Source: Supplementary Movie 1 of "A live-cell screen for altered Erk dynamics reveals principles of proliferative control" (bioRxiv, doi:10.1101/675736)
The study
The authors film Erk kinase activity in single living primary mouse keratinocytes (skin cells from the basal epidermis of newborn CD1 mice), test how kinase inhibitors affect it, and ask how Erk signalling relates to cell proliferation.

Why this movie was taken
It is part of the baseline description of the cells, with no drug. Cells were plated on fibronectin-coated glass, put in high calcium to form an epithelial monolayer, and kept in growth factor-free medium, starting 8 h before imaging. They express KTR-BFP, an Erk activity reporter, shown in grey; a nuclear marker, H2B-RFP, is also present but not shown. The reporter moves between nucleus and cytoplasm: a nucleus brighter than its cytoplasm means low Erk activity, a nucleus that dims relative to the cytoplasm means higher activity. Reporter level differs from cell to cell. Single panel, spinning-disk confocal, 20X air objective, one image every 2 min for 24 h. Timer is hh:mm; scale bar 30 µm.

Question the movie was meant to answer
What does Erk activity look like over a day in individual keratinocytes given no external growth factors?

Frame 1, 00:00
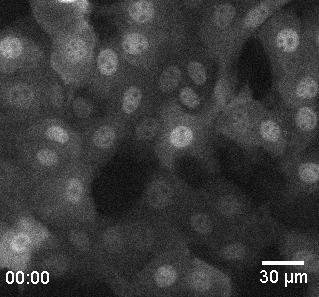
These basal keratinocytes, coupled into a sheet by high calcium, carry the Ras–Raf–MEK–Erk cascade, which normally relays signals from receptors such as EGFR to drive proliferation. Active Erk phosphorylates the KTR, which masks its nuclear import signal and favours export; when Erk falls, phosphatases reverse this and the reporter returns to the nucleus within minutes. The nucleus-to-cytoplasm ratio therefore reads Erk activity cell by cell, whatever the reporter level. With external growth factors withdrawn 8 h earlier, the movie asks whether Erk stays off or whether cells still activate it, for example through ligands they or their neighbours release, as is known in other epithelia.

At the start, Erk activity is low in most readable cells: KTR is concentrated in their nuclei, where darker spots, probably nucleoli, exclude it. The sheet is not uniform, though. A few cells, including one above the central dark area, have nuclei barely distinguishable from their cytoplasm, suggesting higher Erk activity next to quiet neighbours. Overall brightness differs mainly because expression differs, and the dark areas could be non-expressing cells or gaps in the monolayer. One frame cannot tell whether the more active cells are steadily active or caught mid-pulse.

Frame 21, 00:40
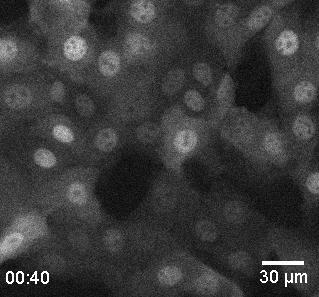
Erk is firing in brief, separate pulses in individual keratinocytes, even without added growth factors. Beside the large dark area on the left, one cell keeps KTR nuclear until about 00:16, loses that contrast by 00:20–00:24 as its cytoplasm brightens, and regains it by 00:40. This is redistribution rather than focus drift, and a single nucleus returning without rounding argues against mitosis. The bright lower-left cell pulses earlier, a bottom-edge cell near 00:24, and an upper-right cell only around 00:08. The active upper-left cell shuts down by 00:16, so it was caught in a pulse, whereas the broad cell right of centre keeps an indistinct nucleus throughout. By 00:40, two upper-central cells have newly exported KTR.

Because neighbours are out of step, a shared medium disturbance is unlikely. Probably local or self-made EGFR ligands, or spontaneous Ras–Raf activation, start each pulse, and negative feedback plus phosphatases end it; the reporter cannot distinguish these.

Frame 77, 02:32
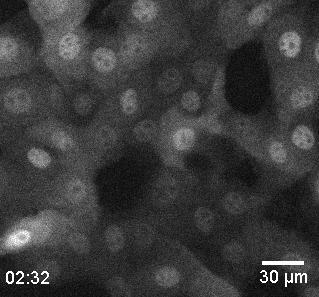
Individual keratinocytes are now firing repeatedly, so Erk activity here is a series of pulses rather than a single response to growth factor withdrawal. The cell beside the large dark area, which pulsed near 00:20, exports KTR again around 01:00, 01:36, 02:04 and 02:32 and re-imports it in between, roughly one pulse every half hour. The upper of two small nuclei to its upper left dims at 00:52, 01:32, 01:52 and 02:20–02:32, while its partner dims weakly at 01:36 and strongly at 02:00. Firing times and rates therefore differ even between adjacent cells.

The bright central cell pulses too: its nucleus fades almost completely at 01:24, recovers by 01:44 and dims again at 02:28. One upper-central cell that had exported KTR at 00:40 regains it by 00:56. The broad cell right of centre shows a faint nucleus by 01:36, so it is not steadily fully active. Several left-hand neighbours are active together at 02:32, possibly through shared local ligand, but chance overlap is equally plausible. Recovery between pulses probably reflects negative feedback and phosphatases resetting an excitable cascade.

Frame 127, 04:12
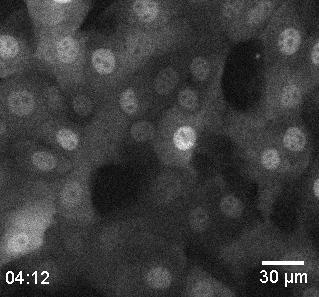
Erk pulses continue at very different rates from cell to cell, with no sign of the sheet falling silent more than 12 h into growth factor withdrawal. The cell at the upper edge left of centre exports KTR around 02:44, 03:16 and 03:52, recovering after each, a pulse about every 35 min. The bottom-edge cell completes a pulse around 03:32. The bright central cell keeps a strong nucleus for most of the interval but dims partly at 03:12 and 03:44, so it pulses weakly rather than being silent.

The left-hand cluster active at 02:32 breaks up: two cells re-import KTR by 02:48, and the upper small nucleus then stays mostly nuclear. Its partner instead fires strongly at 03:08 as the cell beside the dark area dims, and both are dim again near 04:04. Such partial, changing overlap favours chance over lasting coordination of the whole cluster.

By 04:12 the bright lower-left cell and several right-hand cells have newly exported KTR, while others nearby remain quiet. The lower-left cell broadened over the preceding hour, before its nucleus dimmed. Spreading might promote Erk activation, but one example cannot show that.

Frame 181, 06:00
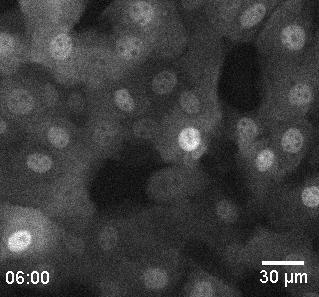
Erk keeps pulsing at cell-specific rates, and cells now also change rate. The left-hand cell beside the large dark area dims its nucleus at about 04:44, 05:20 and 06:00 and re-imports KTR between, a pulse every 36–40 min. The lower of its two small neighbours dims about 8 min after the first two, at 04:52 and 05:28, which could be a local relay or chance. The right-hand cell of the lower-right cluster fires at 04:28, 04:48 and 05:32, recovering after each. An upper-right cell pulses at 05:04, and an upper-left cell at 05:44, recovered by 06:00.

The broad cell right of centre, long mostly active, has a distinct nucleus from about 04:20 onward, though it dims somewhat near 05:24, so its high-activity state was not fixed. The bright lower-left cell also re-imports KTR progressively yet stays spread, which argues against spreading being enough to sustain Erk. The bright central cell shows only shallow dips.

Such switching suggests a cell's firing rate reflects an adjustable state, perhaps local ligand or receptor level or feedback strength, rather than permanent identity.

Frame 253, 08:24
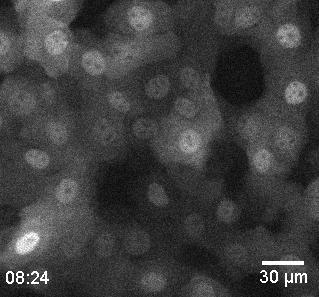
Erk pulsing continues across the sheet, including in the bright central keratinocyte, which loses most of its nuclear KTR at 06:04, refills by 06:12 and dims again at 08:24–08:28. The right-hand cell of the lower-right cluster dims on its own schedule, near 06:20, 06:56 and 08:08–08:24, and several other right-hand cells join it by 08:28. Shared local ligand is possible there, but chance is not excluded. Elsewhere neighbours remain out of step: the upper-left cell fires at 06:48, the cell at the upper edge at 07:36.

Just below the central cell, a keratinocyte divides. Its broad oval body has no distinct nucleus at 06:00, is cleft into two by 06:24–06:32, and each half holds a small KTR-filled nucleus by 07:00–07:12. Because nuclear envelope breakdown mixes the reporter, its even filling during mitosis need not mean active Erk. The left daughter loses nuclear KTR near 07:24 and regains it by 07:36, whereas the right daughter fades by 08:24 while the left stays filled, so sisters fire independently within two hours of division.

The bright lower-left cell stretches and its nucleus elongates by 07:36, with only a modest loss of nuclear contrast, further evidence that shape change alone does not drive strong Erk activation.

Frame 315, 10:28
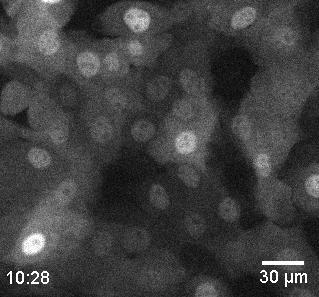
Erk pulsing continues, and the right-hand cells increasingly fire close together. The cell above the lower-right cluster fires at 09:20 and the topmost cell at 09:24, while the cluster's right-hand cell dims at 09:16 and 09:36. By 10:08 all three are nuclear. The middle one then starts to export KTR at 10:24, and by 10:28 it and the cluster's right-hand cell have lost contrast and the topmost has dimmed. Activation within about 8 min suggests a local trigger, such as shared ligand, although cells firing this often will sometimes coincide. The cluster's lower cell does not join, becoming more nuclear instead.

Elsewhere firing stays independent: the upper-edge cell pulses alone at 09:44, the small lower-right nucleus fades at about 08:42, 09:20 and 10:04, and the bright central cell dims moderately at 09:16 and 10:20.

Two cells divide. An upper-left cell is compact by 09:28, with a dark central band consistent with aligned chromosomes, cleaves at 09:48–09:52, and leaves two daughters whose nuclei refill with KTR by about 10:16. At far left, an evenly filled oval cleaves at 10:20–10:24. Around mitosis, nuclear envelope breakdown mixes the reporter, so even KTR there need not mean active Erk. Division without added growth factors fits residual self-sustained signalling, or prior commitment.

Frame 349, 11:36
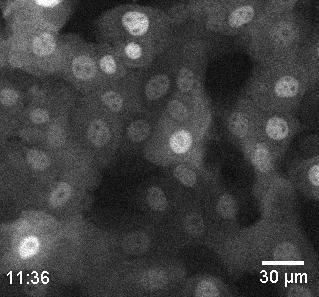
Erk activity now appears in local, short-lived groups of cells that do not stay locked together. The three right-hand cells active at 10:28 all re-import KTR by 10:40, so export and recovery each fit within about 20 min. The middle one then fires strongly on its own at 11:16, and the topmost dims near 11:00 and again by 11:36, so their shared activation does not repeat as a unit.

A second group fires in spatial order. The left of the two upper-left sisters fades at 10:28–10:32, its left neighbour at 10:36, the right sister at 10:40 and the upper-edge cell directly above that sister at 10:44, and all are nuclear by 11:04. Activity thus moves broadly rightward across four cells in about 16 min. This fits local spread, probably by released EGFR ligand, as cell-to-cell Erk propagation in mouse epidermis requires EGFR ligands [PMC4337632], though coincidence remains possible. At 11:12 the left neighbour fires again without the sisters. The lower cell right of centre pulses at 10:40 and 11:12, and two small left-hand cells lose nuclear KTR together at 11:20–11:24.

The two far-left bodies flatten and close their gap by 10:48, then show separate KTR-filled nuclei by 11:24–11:36, consistent with low Erk in both daughters.

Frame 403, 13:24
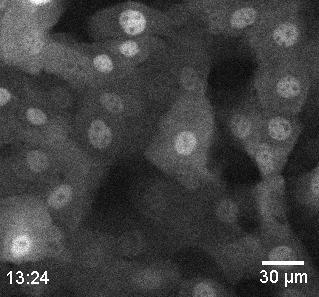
Erk activity has spread into the largest group yet. At 13:24, about six weakly expressing keratinocytes above, left of and below the bright central cell have lost nuclear KTR contrast, although most were nuclear at 13:04. The central cell fires first, dimming at 13:08–13:12 and already recovering as its neighbours follow at 13:16–13:24, and sharp nuclei elsewhere argue against focus drift. That order fits released EGFR ligand passing outward from one cell, but chance overlap remains possible, and the central cell's previous pulse at 12:12 recruited no comparable group, so one cell firing is not enough.

The upper-left cells fire in varied order: the left sister dims at 11:44 and 12:12, and its left neighbour at 12:08 and 12:28. Then the upper-edge cell fires at 12:52, both sisters by 12:56–13:00, and the left neighbour at 13:20–13:24 as the sisters recover. The uppermost right-hand cell re-imports KTR by 11:52 and stays mostly nuclear.

The bright lower-left cell extends toward its right by 12:48, then retracts with KTR still nuclear, so it can remodel its edge while Erk stays low.

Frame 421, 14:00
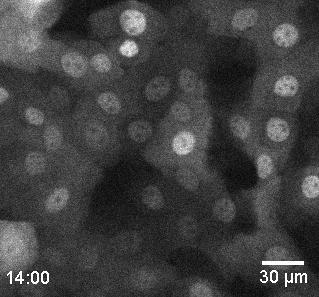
The group activated around the central cell shuts Erk off almost together. Its nuclei begin to refill with KTR at 13:28 and most are distinct by 13:36–13:44, while the bright central cell stays quiet. This tight recovery supports a shared trigger, probably a brief ligand release, ended by each cell's own feedback and phosphatases.

Two stacked right-hand cells export KTR at 13:28 and regain nuclear contrast by 13:36, so a pulse can last under about 12 min and sparser viewing has probably missed others. The left presumed sister exports KTR by 13:48 and is recovering by 14:00 while its partner stays nuclear, again showing that sisters can diverge. The elongated nucleus above the bright lower-left cell dips alone at 13:36.

That lower-left cell retracts, and its nucleus loses contrast from 13:36, becoming indistinct by 14:00. Erk activation is one explanation, but mitotic entry with nuclear envelope breakdown is another; the hidden H2B would distinguish them.

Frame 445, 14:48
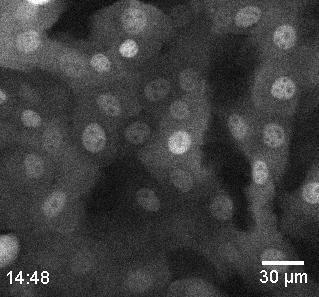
Erk fires in short sequences that pass between some neighbours but do not recruit them reliably. The upper-edge keratinocyte begins exporting KTR at 14:08, and the right-hand sister directly beneath it follows strongly at 14:16; both are recovering by 14:24. The left sister then fires at 14:28–14:32 and its left neighbour at 14:40. Activity therefore runs leftward along these four cells, opposite to the 10:28–10:48 sequence. The upper-edge cell fires again by 14:40–14:44, yet the right sister stays nuclear. Its feedback may still be refractory, or the pulses may be independent. The central cell also fires, peaking near 14:12–14:16, and the cell just below it loses nuclear KTR at 14:24.

Above the lower-left cell, the elongated nucleus dims at 14:16–14:24, about 40 min after its last pulse, and its upper neighbour exports KTR at 14:32.

The lower-left cell shows a faint nucleus again from 14:08, weakening the case for envelope breakdown at 14:00. It then withdraws across the field edge until only an evenly bright margin remains, so its Erk state can no longer be read.

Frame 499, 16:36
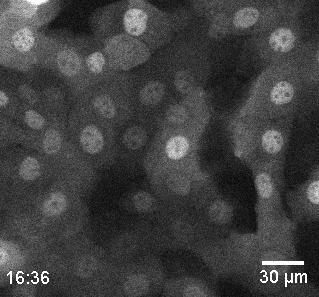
Erk activity again passes through a few neighbours and then shuts off, without recruiting the whole sheet. In the right-hand group, the upper of the two cells beside the narrow cell fires at 15:28 as the lower one dims. The narrow cell, which borders the central dark area, exports KTR at 15:44, its upper neighbour again at 15:48 and its lower neighbour at 15:52, and all three are nuclear by 16:04. That order suits a local ligand relay, although the upper neighbour's earlier pulse needed no narrow-cell lead. The narrow cell is firing again at 16:36, with both neighbours still nuclear. The central cell pulses at 16:00, together with the cell just above it, but its left neighbours keep KTR nuclear.

At upper left, the left sister and its left neighbour dim together near 15:12. The upper-edge cell then fires at 15:20, the right sister beneath it from 15:28, the left sister at 15:44 and the left neighbour at 16:00, a leftward order like that at 14:08–14:40. The right sister fires again by 15:52 and from 16:20, filling evenly at 16:36; another Erk pulse is likely, although mitotic entry is possible.

The lower-left cell re-enters the field, with KTR concentrated in a nucleus at its edge by 16:36; no division is visible.

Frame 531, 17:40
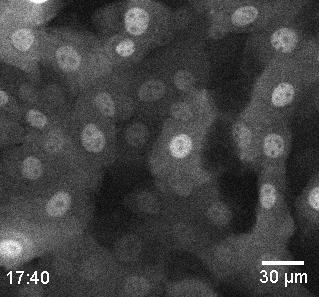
Erk activity relays outward through the right-hand group, repeating its earlier order. The narrow cell bordering the central dark area is already active at 16:36. By 16:44 both its upper and lower neighbours have lost nuclear KTR, the far-right edge cell dims by 16:48, and the next cell up by 16:56–17:00. The first three are nuclear again by 17:08. The narrow cell also led at 15:44, which favours a local cue such as released EGFR ligand, though two repeats could be chance and this reporter cannot show ligand.

The right-hand sister beneath the upper-edge cell regains one KTR-filled nucleus by 16:48, so it had pulsed rather than entered mitosis. The upper-edge cell dims only at 16:40–16:44, after the sister, reversing their 14:08 order. The right sister fires again at 17:20 together with the left sister, which also exports KTR at 16:56 and from 17:36. Such rapid repeats imply fast resetting by feedback and phosphatases. The left sister's outer neighbour fires only at 16:44–16:48.

The lower-left cell shows one KTR-rich nucleus near the field edge, with no sign of a sister.

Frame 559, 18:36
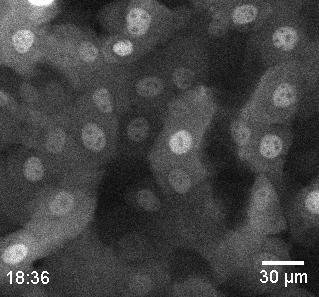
Erk activity again passes between neighbours in an order seen before. The upper-edge cell starts exporting KTR at 17:52 and is indistinct by 17:56, and the right-hand sister beneath it has lost nuclear contrast by 18:00. The first recovers by 18:08, the second from 18:16, matching their 14:08–14:16 sequence. This repeat suggests a local ligand relay, though either cell can fire alone. The left sister behaves differently: it stays indistinct until about 18:20, more than 40 min in all, then recovers by 18:28–18:36. Sisters thus differ in pulse duration as well as timing. The left sister's outer neighbour fires briefly at 17:52 and fades again near 18:32.

In the right-hand group, the narrow cell and its lower neighbour dim together at 18:16 and recover by 18:24. The cell below them fires separately at 17:56–18:00 and again by 18:24, remaining mostly active at 18:36, so neighbours differ in pulse duration too. The central cell dims only slightly while the cell above it activates.

The bright lower-left cell probably extends toward the dark area with KTR still nuclear. The elongated nucleus above it dims sharply at 18:24, then partly refills, so protrusion and Erk activation remain separable.

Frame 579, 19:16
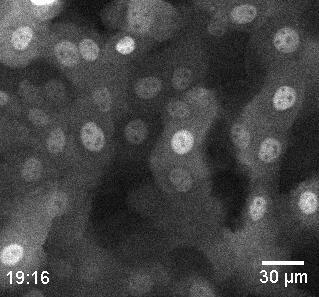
Erk pulses continue to differ in length and only sometimes pass between neighbours. The upper-edge keratinocyte exports KTR by 18:52–18:56 and is still indistinct at 19:16, yet the right-hand sister beneath it stays strongly nuclear, so their earlier relay is not obligatory. The left sister and its outer neighbour are quiet from about 18:48. In the right-hand group, the lower neighbour of the narrow cell loses nuclear KTR at 18:56 and recovers by 19:04, whereas the cell below, active since 18:24, refills only from 18:56. Probably feedback strength or input duration differs between them.

At lower left, the elongated nucleus's upper neighbour dims at 18:56, is nearly indistinct by 19:00, and partly recovers afterwards. The elongated nucleus itself is distinct at 18:56 and dims at 19:04–19:08. This reverses their 14:16–14:32 order, so neither is a fixed initiator.

The long extension from the bright lower-left cell narrows and retracts alongside this elongated nucleus. The two overlap in the image, so which cell owns its far end is uncertain. Retraction begins before the elongated nucleus's pulse, but causation is unresolved.

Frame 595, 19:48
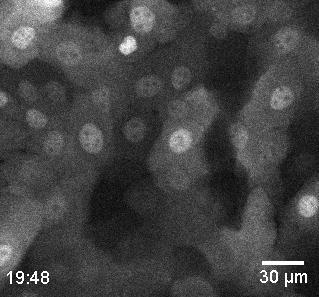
Erk pulses sweep through several small groups, and the right-hand group now fires in a new order. The narrow cell's upper neighbour exports KTR so fully by 19:36 that its nucleus is darker than its cytoplasm, with the top cell dimming alongside it; the cell at the bottom of the group follows by 19:44, and the narrow cell's lower neighbour by 19:48. The narrow cell shows only a shallow dip, so it is not a required initiator. The upper neighbour is nuclear again by 19:44, within about 12 min, probably through fast phosphatases and feedback.

At upper left, the left sister exports KTR by 19:28, partly refills, and by 19:44 exports it again so strongly that its nucleus is darker than its cytoplasm. Its outer neighbour is fading at 19:48, while the right sister stays strongly nuclear, so the sisters are far apart in activity. The cell below the central one activates by 19:28 and stays active, while the central cell dims only slightly.

The bright lower-left cell pulses at 19:32–19:40, and the upper neighbour of the elongated nucleus loses nuclear KTR by 19:44, consistent with relay. Exported reporter fills the extension up to the elongated nucleus, so that extension probably belongs to the bright cell.

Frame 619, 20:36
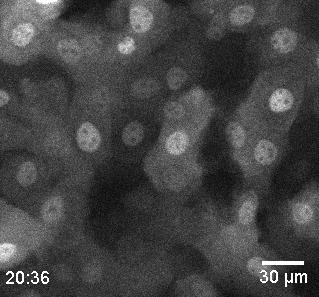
Erk now switches on almost together in a left-hand group. At least three small neighbours above and left of the large dark area keep KTR nuclear through 20:28 and lose that contrast by 20:32–20:36. The larger nucleus among them stays filled, and so does the cell just below, so a shared cue, probably released EGFR ligand, does not trigger every cell equally.

The upper-edge cell exports KTR by 20:16 and the right-hand sister beneath it by 20:20, and both are recovering by 20:28. The cell below the central one, nuclear again by 20:12, fires anew at 20:20, and the central cell follows at 20:28, consistent with relay.

Rhythm remains cell-specific. The narrow cell's lower neighbour is active at 19:48 and 20:20 but quiet between, whereas the bottom cell recovers at 19:56, then remains mostly active from 20:04 to 20:32. The bright right-edge cell fires a brief pulse of its own, losing nuclear contrast by 20:32 and already refilling at 20:36.

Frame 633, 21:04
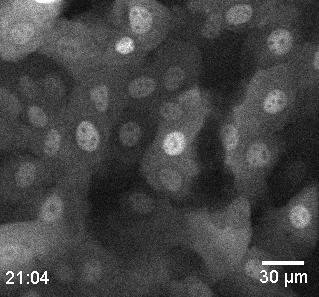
Erk shuts off across the left-hand group as synchronously as it switched on, while the next cell down briefly takes over. The three small cells active at 20:36 are refilling their nuclei with KTR by 20:40, just as the cell below them loses nuclear contrast, and all four are nuclear by 20:56. This order fits released EGFR ligand moving outward as feedback resets the first responders.

In the right-hand group, the narrow cell's upper neighbour and the bottom cell export KTR together by 20:48, and the lower neighbour between them follows at 20:56. Simple stepwise passage down the group cannot explain that order. The bottom cell recovers by 21:00 and fires again at 21:04, about 16 min later, so its refractory period must be short.

At upper left, the bright cell and its right-hand neighbour activate around 20:56–21:00. The upper-edge cell pulses at 20:52 without the right-hand sister beneath it. The bright lower-left cell spreads, then loses nuclear KTR by 21:04. The right-edge cell has refilled its nucleus by 20:44, ending its pulse within about 12 min.

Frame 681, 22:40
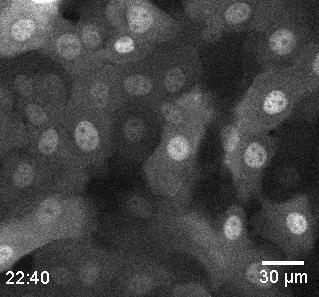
Erk activity between the upper-edge keratinocyte and the right-hand sister beneath it has no fixed direction. Here the sister fires first, losing nuclear KTR by 21:28 while the upper-edge nucleus is still distinct. The upper-edge cell exports KTR from 21:36 to 21:48, and the sister, partly refilled by 21:40, fires again, its nucleus darker than its cytoplasm at 21:52. At 22:24 the upper-edge cell fires strongly and the sister stays nuclear, as at 14:40. This fits back-and-forth ligand exchange limited by refractoriness, but independent pulses remain possible. The bright upper-left cell dims near 22:16, and the left sister and its outer neighbour near 22:24; all have recovered by 22:40.

Pulse duration varies in the right-hand group. The narrow cell and its lower neighbour activate by 21:20; the neighbour recovers by 21:36, but the narrow cell refills only from about 22:08. The cell below the central one stays indistinct from 21:20 onward, suggesting sustained activity, while the central cell only dips at 21:28–21:36 and 22:08.

The bright lower-left cell recovers by 21:36 and extends past the elongated nucleus with KTR nuclear, so it can protrude while its Erk is low.

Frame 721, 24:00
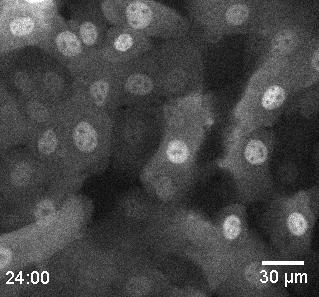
Erk pulses continue to the end of the day, some 32 h after growth factor withdrawal, so these keratinocytes sustain signalling without external ligand. In the right-hand group, the narrow cell's lower neighbour exports KTR by 22:48 and its upper neighbour by 22:56–23:00; both are nuclear again by 23:08. The narrow cell follows, dim at 23:04 and indistinct at 23:20, then refills by 23:36 and fires again by 24:00, when the top cell also activates. It is therefore sometimes a follower.

The right-hand sister fires strongly at 22:56–23:04, between two weaker dips of the upper-edge cell above it, at 22:48 and 23:08–23:12. Which leads is ambiguous, which fits mutual ligand exchange or independent firing. The left sister and its outer neighbour stay quiet throughout, so the two daughters end the day in different firing states.

The cell below the central one regains a visible nucleus by 23:44–24:00, so its apparently sustained activity also ends. Differences between cells lie mainly in pulse frequency and duration, probably set by local ligand and feedback; any link to proliferation is untested here.

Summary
In these growth factor-starved keratinocytes, the Ras–Raf–MEK–Erk cascade switches on and off in pulses. Active Erk drives KTR out of the nucleus; when Erk falls, phosphatases let it return. At 00:00 most readable nuclei are KTR-rich, so Erk is low, but a few cells are already active. Single cells then fire repeatedly: the cell beside the large dark area pulses near 00:24, 01:00, 01:36, 02:04 and 02:32. In 18 cells followed through the day, pulses come about 0.9 times per hour, with a median gap of 52 min but a broad spread (about 30–110 min). Strong pulses rise and largely recover within about 12 min (13:28–13:36, 19:36–19:44), whereas the cell below the central one looks active for roughly two hours from 21:20.

Neighbours usually fire out of step, but local groups sometimes activate together, on the right at 10:28, around the central cell at 13:24 and at left at 20:32. Released EGFR ligand may link them, with negative feedback probably ending each pulse. At least three cells divide, and pulsing persists to 24:00, about 32 h after withdrawal.

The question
Without external growth factors, Erk is neither silent nor uniformly active. Individual keratinocytes produce irregular pulses all day over a mostly low baseline, and they differ in frequency and duration. Rates also change within a cell: the broad cell right of centre leaves its mostly active state after about 04:20. Even the bright central cell, usually nuclear, pulses from the start (01:24, 02:28, 06:04).

The movie answers the descriptive question clearly. The best evidence is the sequences at 00:16–00:40, 13:08–13:44 and 20:28–20:56. Irregular, brief pulses are also known in human keratinocytes [PMC7395546]. Counts are approximate for dim cells. The movie does not show the cause of pulses or any link to proliferation.

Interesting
Neighbouring cells sometimes activate in short local sequences without a fixed leader. The upper-edge cell precedes the right-hand sister beneath it at 12:52, 14:08 and 17:52, but follows her at 16:40 and 21:36, and a four-cell sequence runs rightward at 10:28–10:48 and leftward at 14:08–14:40. EGFR-ligand relay is known in mouse epidermis [PMC4337632]. However, across the cells followed, neighbours' pulses overlap hardly more often than when their timings are shifted at random. Relay is plausible, but most single coincidences here could be chance. Metalloprotease inhibition and more cells would test it.

Sister cells diverge. The upper-left pair, visibly born by cleavage at 09:48–09:52, fire together at 12:56 but separately by 14:16–14:32; near 19:44 the left is strongly active while the right is quiet, and at 22:56 the reverse. Firing state may be inherited only briefly. The divergence and sisterhood are clear for this pair; more pairs are needed to generalise.

The bright lower-left cell extends with KTR nuclear around 21:36–22:40, and again has a KTR-rich nucleus beside a long extension at 24:00. Protrusion may not require high Erk at that moment. Confidence is low, from one cell whose extension overlaps a neighbour; a membrane marker plus acute MEK inhibition would test it.

